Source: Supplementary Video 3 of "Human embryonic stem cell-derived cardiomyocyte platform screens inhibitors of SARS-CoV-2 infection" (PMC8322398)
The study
The authors differentiate human embryonic stem cells (H9 line) into cardiomyocytes in culture, using a protocol intended to give spontaneously contracting cells. They expose these cells to a lentivirus carrying the SARS-CoV-2 spike protein on its surface, and use the system to test compounds that might affect viral entry. The lentivirus is an HIV-1-based vector encoding GFP, not live SARS-CoV-2.

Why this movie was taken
It is one of five brightfield recordings comparing cultures given different virus treatments. The culture here received 100 µL of spike-pseudotyped lentivirus, the largest of three volumes (25, 50 and 100 µL). The companion recordings include cells given 100 µL of a control lentivirus with the VSV-G envelope and cells given no virus. This is a single-panel brightfield view with no fluorescent marker shown, so GFP cannot be seen and infected cells cannot be told apart by colour. No clock or scale bar is visible in the frames seen; the frame interval, the scale and the exact time after virus addition are not stated for this movie.

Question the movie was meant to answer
What do the cells look like, and what movement, if any, do they show, after exposure to this amount of virus?

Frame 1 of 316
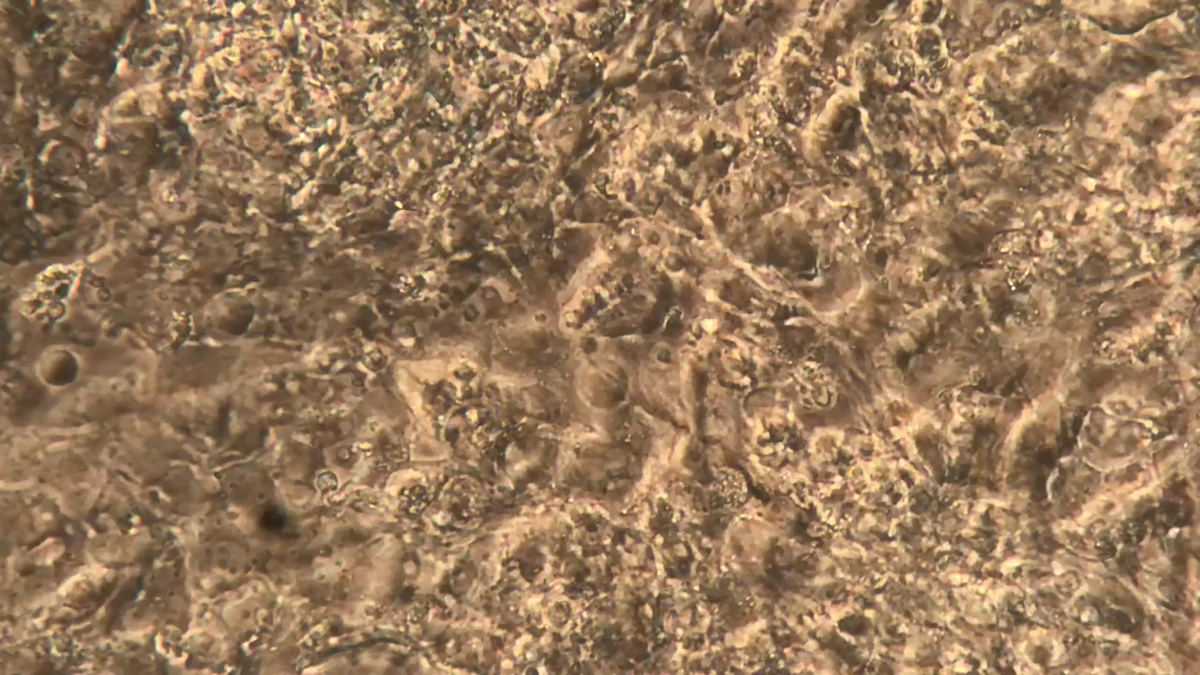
This culture is a dense, layered sheet of cardiomyocytes derived from H9 human embryonic stem cells, probably mixed with non-muscle cells, as is common in such differentiations. In working cardiomyocytes, an action potential opens L-type calcium channels, the sarcoplasmic reticulum releases more calcium, and sarcomeres shorten; gap junctions spread the beat, so neighbours tug together. The spike-bearing lentivirus should bind ACE2 and, after protease priming of spike, fuse and deliver a GFP genome. It generally cannot replicate, so any harm would have to come from the particles, spike-driven fusion or the transduction itself, rather than from spreading infection.

Here the sheet is still attached but uneven. Flatter, smoother cells occupy the middle and left, while crowded, granular material with many small refractile bodies covers much of the rest. Elongated strands, perhaps cell borders or bundled processes and matrix, cross the centre, and several clusters of round vesicles look like vacuolated or blebbing cells. These suggest stress or death in part of the culture, but long differentiation also sheds dead cells, so only the no-virus and VSV-G recordings could tie them to spike. Sarcomeres are not resolved, and one still cannot show whether the sheet beats.

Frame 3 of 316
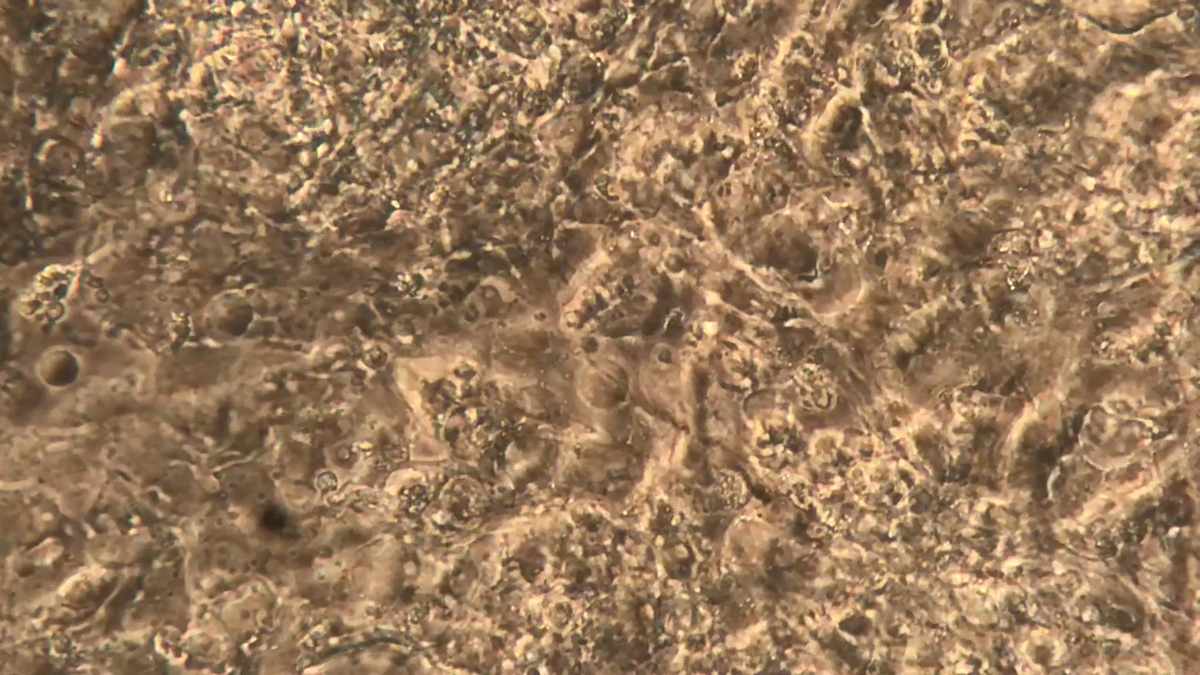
The cardiomyocyte sheet does not twitch over these three frames, but it is not perfectly still. The flatter cells slide back very slightly toward their far edge, while the bright body beside the central strands creeps slightly away from them. The movement is slow and varies across the sheet, with no abrupt shared tug such as coupled muscle would give. It could be elastic settling after an earlier pull, slow passive movement or small vibration. I would not read the faint texture changes among the crowded granular cells as blebbing.

This near-stillness says little yet about whether the virus has affected beating. Stem-cell-derived cardiomyocytes commonly rest for a second or more between beats, while calcium is returned to the sarcoplasmic reticulum or pumped out and the sarcomeres relax. If the recording runs at ordinary video speed, which is not stated, this interval is only a small part of one cycle. The sheet could be in that resting phase, or this patch could be non-muscle, uncoupled or damaged cells that never contract.

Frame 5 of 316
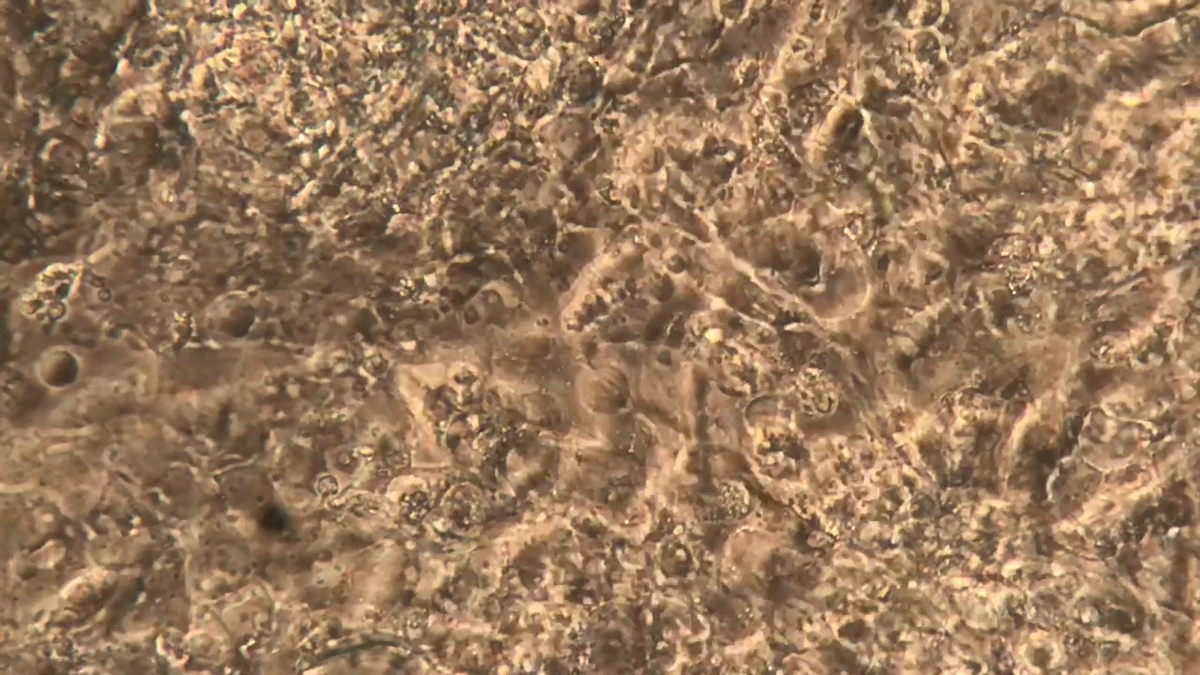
The sheet has probably begun to contract, pulling its central cells away from the strands. The vesicle clusters, bright body and smooth dome are displaced together, mostly between frames 3 and 4, and are still displaced at frame 5. The crowded granular cells beyond the vesicle clusters are carried the same way and just as far or further, while tissue on the opposite side of the view shifts obliquely. At the far edge of the flatter cells the large round cell hardly moves, and the vesicle cluster beside it is only starting to slide. Such uneven movement fits local force better than drift of the whole dish.

The likely driver is calcium-triggered sarcomere shortening. The gap between the bright body and the nearest strand widens by about 5%, so this central strip is being stretched rather than shortened; the muscle doing the pulling probably lies elsewhere in the sheet or out of view, and the vesicle-laden cells are carried passively. This favours the earlier resting-phase reading. One displacement cannot show a rhythm; return and repetition would.

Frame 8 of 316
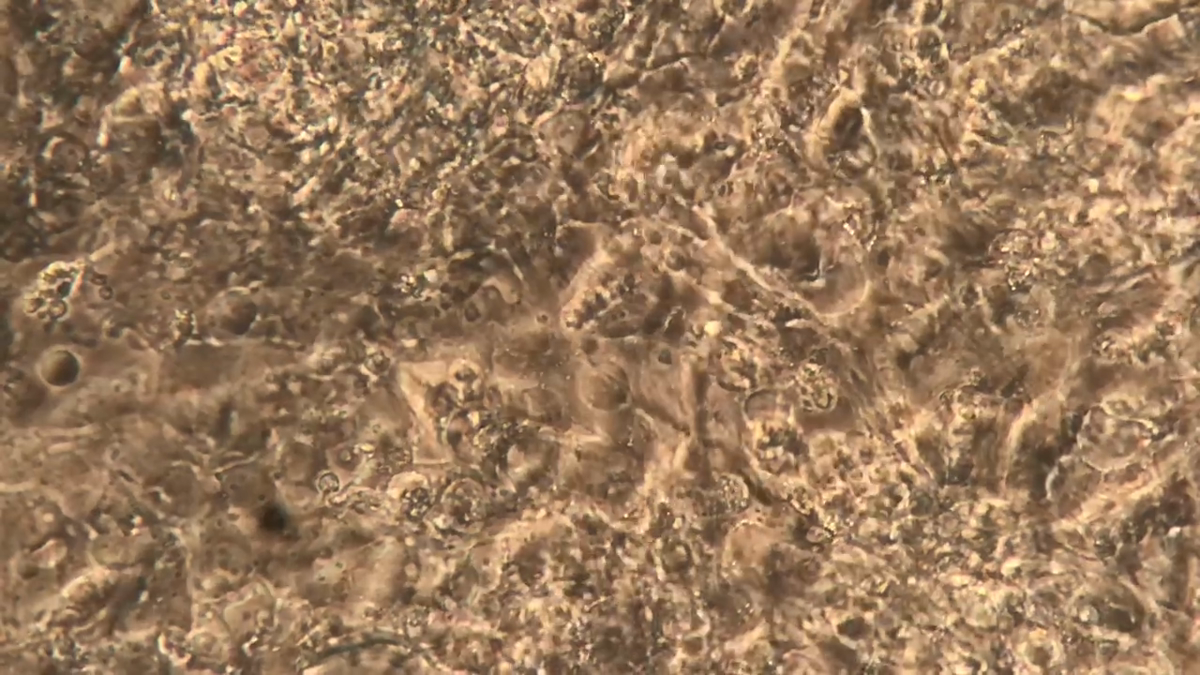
The tissue around the central strands is relaxing. The bright body has moved back toward the strands in three similar steps and now lies close to where it was before the pull, while the smooth dome and large vesicle cluster have covered about three quarters of their way back. A fast pull followed by a slower return fits a heartbeat: sarcomeres shorten as calcium is released, then calcium is cleared and stretched matrix and neighbouring cells recoil. Calcium is not measured here.

The flatter cells lag behind. The vesicle cluster at their far edge slides toward the centre while the centre is already recoiling, reaches its limit about two frames after the central peak, and is still largely displaced now. The large round cell beside it shifts only slightly, perhaps because it sits loosely on the sheet. The lag could be slow electrical conduction or a soft passive region being dragged late. One cycle does not yet prove rhythmic beating, and nothing here links the movement to the spike-bearing virus.

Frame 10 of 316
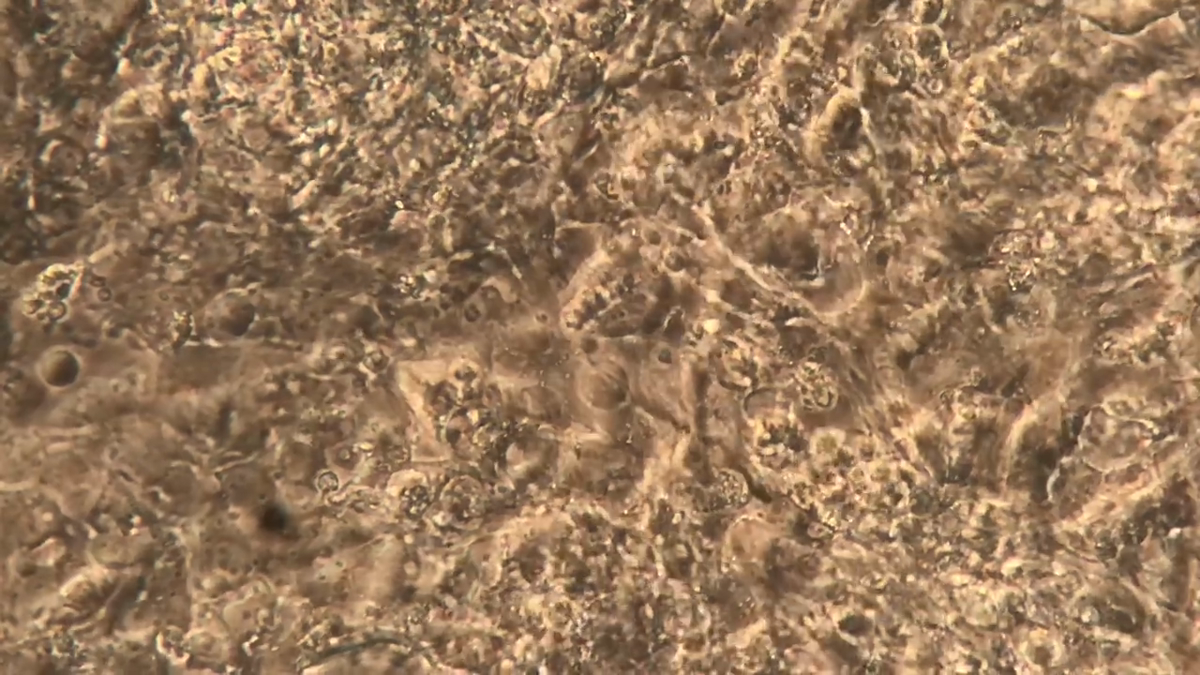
The central tissue is back near its resting position, so the first visible beat is almost complete here. The bright body lies close to where it was at frame 1 and now moves only slightly per frame; the smooth dome and large vesicle cluster are also nearly home. The flatter cells are still sliding back toward their far edge, as expected from their late start. The large round cell there barely shifts.

The slow-down fits the end of relaxation, when sarcomere force has fallen and the stretched matrix and attached neighbours have almost finished recoiling. The pull took about one to two frames and the return about five, the asymmetry expected if contraction is triggered abruptly and relaxation waits on calcium removal. Beside the vesicle clusters, a pale round body that blurred during the pull is sharp again, probably because the layer regains its height, though compression may contribute. This is not evidence of new blebbing or viral injury.

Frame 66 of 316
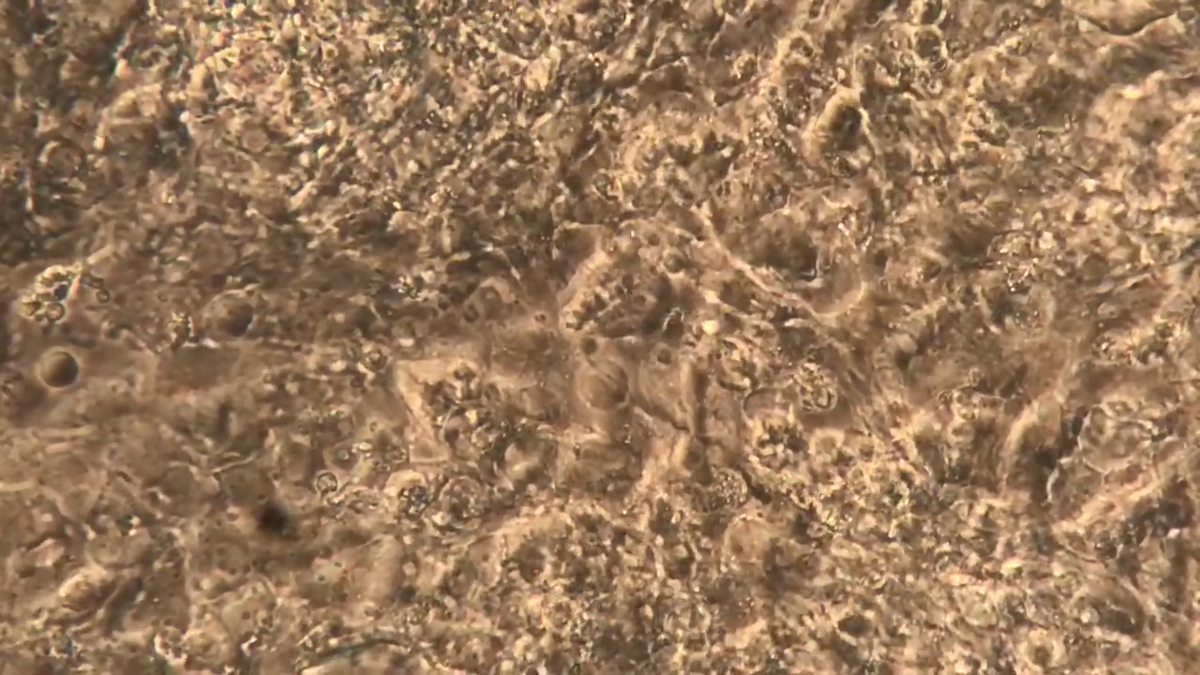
The sheet is beating, and the tissue around the central strands now shows repetition: six further pulls since frame 10, about every nine frames. In the last cycle before the current frame, the bright body and smooth dome jump away from the strands within about one frame, stay displaced for two or three frames, then go back more gradually to where they began. The round cell at the far edge of the flatter cells barely moves.

A quick pull and slower recovery fit fast calcium release and sarcomere shortening, followed by calcium reuptake and elastic recoil, though calcium is not measured here. The even spacing suggests one dominant pacemaker, inside or outside the view, triggering each beat.

The resting layout matches frame 10 closely, with no clear detachment, new blebbing or loss of the vesicle clusters. This culture's muscle therefore still contracts after exposure to spike-bearing virus, but whether its beat is weakened or altered needs the control recordings.

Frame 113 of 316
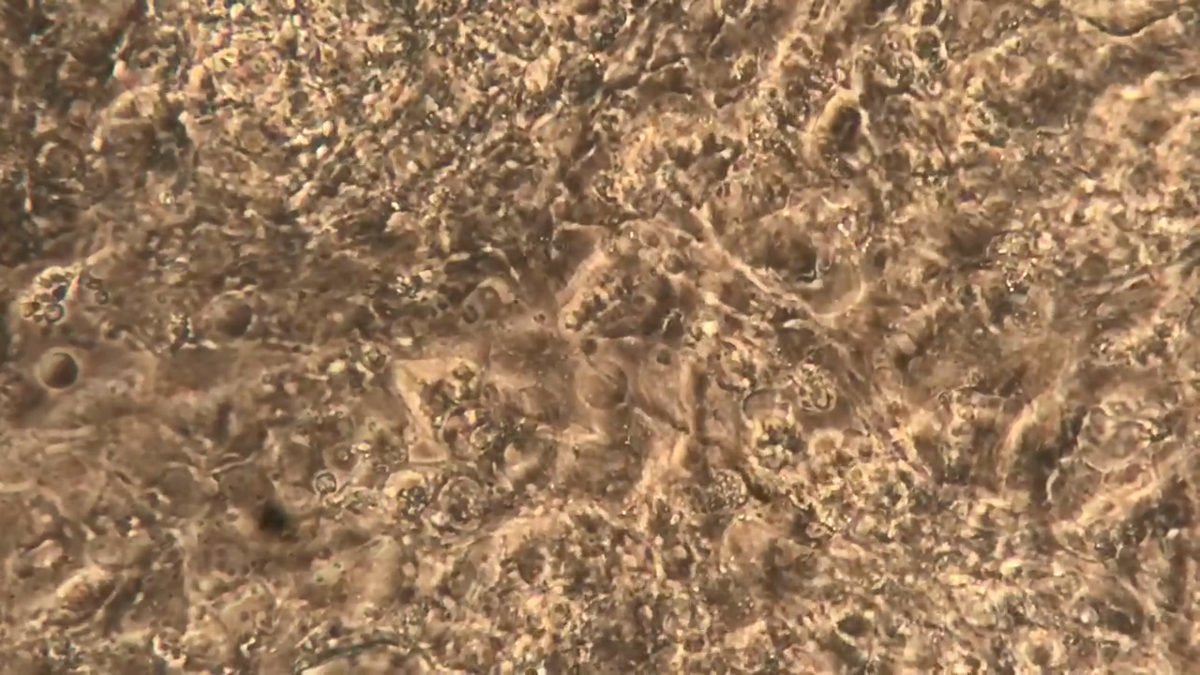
The sheet is still beating, with five more evenly spaced pulls since frame 66, and the beat looks much the same as before. In the cycle leading up to this frame, the bright body, with the vesicle clusters beside it, is pulled away from the central strands within about one frame. It stays displaced for two or three frames, then drifts back over several more. The round cell at the far edge of the flatter cells again barely moves.

Continued beating without visible stimulation suggests automaticity. In other immature stem-cell-derived cardiomyocytes, weak inward-rectifier potassium current, funny current and calcium cycling let the membrane depolarise spontaneously. The trigger could lie in this field or arrive through gap junctions from outside the view.

Between beats the sheet returns to nearly the same layout as at frame 66, so attachments and elastic matrix probably restore it. The whole view, round cell included, shifts very slightly, which looks like slow movement of the dish rather than creep of the tissue. No new blebbing, detachment or cell fusion is evident, but this short recording cannot exclude slower spike-related injury.

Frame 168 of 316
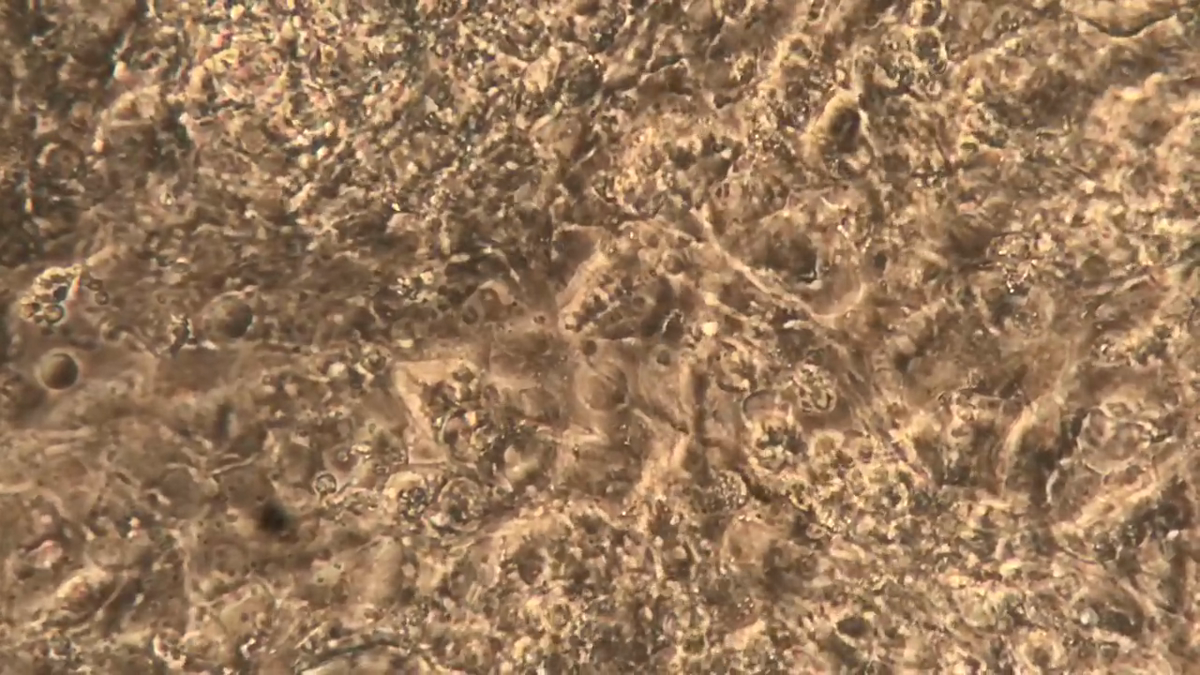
The sheet keeps beating with no visible weakening, six pulls since frame 113 at the same spacing. In the latest beat, the bright body beside the central strands is pulled away over one to two frames, stays displaced for about two, and is nearly back by the fifth or sixth. The direction and size of the pull match earlier beats, so the same contractile cells are probably pulling against the same attachments.

Repeating this requires the calcium that enters in each beat to be removed, mainly by sodium-calcium exchange, while SERCA refills the sarcoplasmic reticulum and ATP lets myosin detach. The near-complete return to the frame 113 layout suggests these processes still keep pace, though neither calcium nor force is measured.

The vesicle clusters keep their form as they are carried along, so they look like a standing feature of the culture rather than damage developing now. No beat is missed or mistimed over this stretch, so the rhythm is regular at this frame resolution. Viral entry and spike-driven fusion cannot be judged here.

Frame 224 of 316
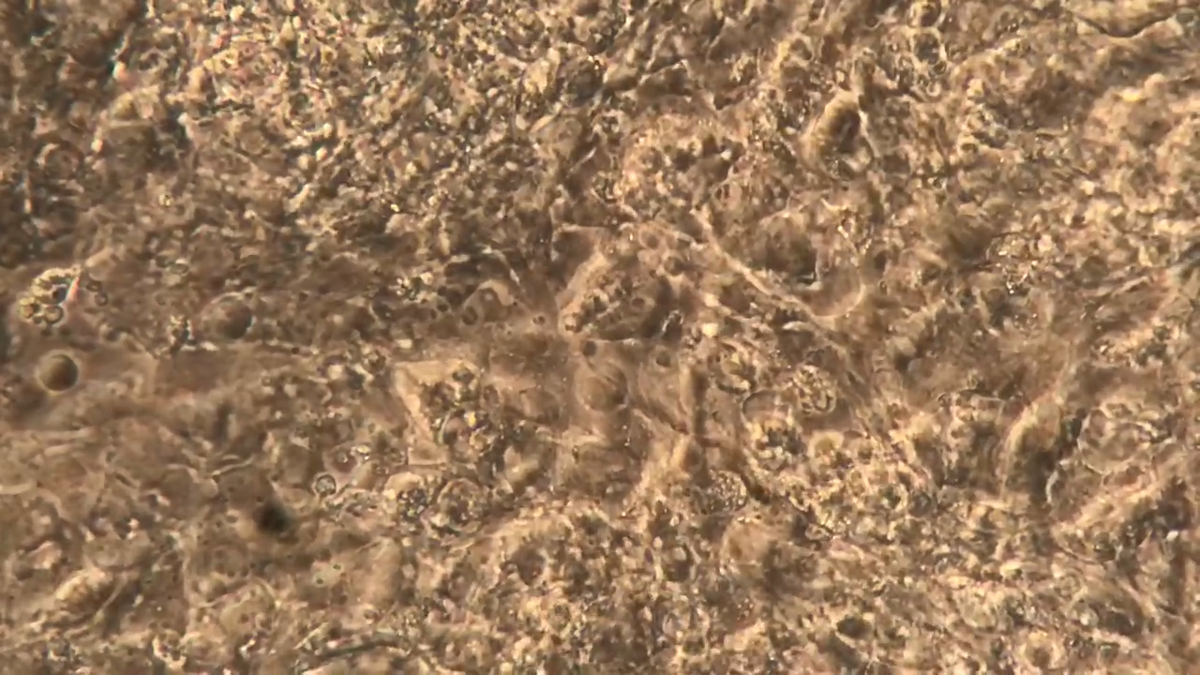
The sheet is still contracting, with no visible weakening since frame 168. In the latest beat, the bright body is again pulled away from the central strands within about one frame, held for two or three, and nearly back by the fifth or sixth. The large round cell at the far edge of the flatter cells does not follow.

During the pull, a curved furrow between the smooth dome and the vesicle clusters darkens, then fades as the tissue returns. The sheet there is stretched along its surface while it is pulled, so the furrow is probably a fold or tilt made by force from muscle beneath or beyond it, which supports the earlier idea that its height changes with each beat.

Between beats, the strands and vesicle clusters keep nearly their frame 168 layout, so the recoil is probably elastic and the attachments are holding. Contraction and relaxation therefore persist after exposure to spike-bearing virus, but nothing here shows which cells were transduced.

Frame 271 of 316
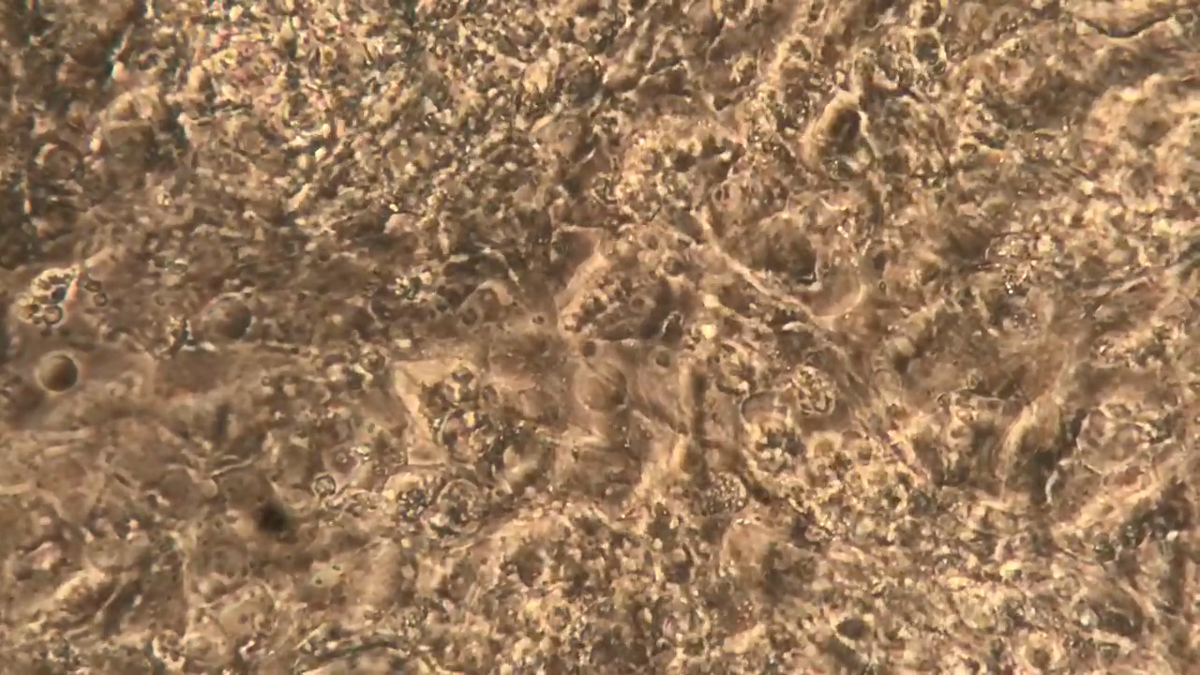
The sheet still contracts and relaxes, with no visible weakening since frame 224. In the latest complete beat the bright body beside the central strands is already partly displaced when first seen, moves furthest a frame later, and is nearly back about four frames after that. For the next few frames it rests close to where it lay at frame 224, before a slight shift that may open the next pull.

That nearly unchanged resting position argues against a growing contracture, which would be expected if calcium stayed high or ATP ran too low for myosin to detach. It cannot exclude a smaller change in calcium handling.

The curved furrow between the smooth dome and vesicle clusters darkens again with the pull, so this folding or tilting is a repeatable part of the beat. It seems to fade slightly after the bright body returns, perhaps because soft passive cells and matrix recover more slowly than the muscle.

No new detachment, blebbing or fusion is visible. Any effect of spike still has to be judged against the control cultures.

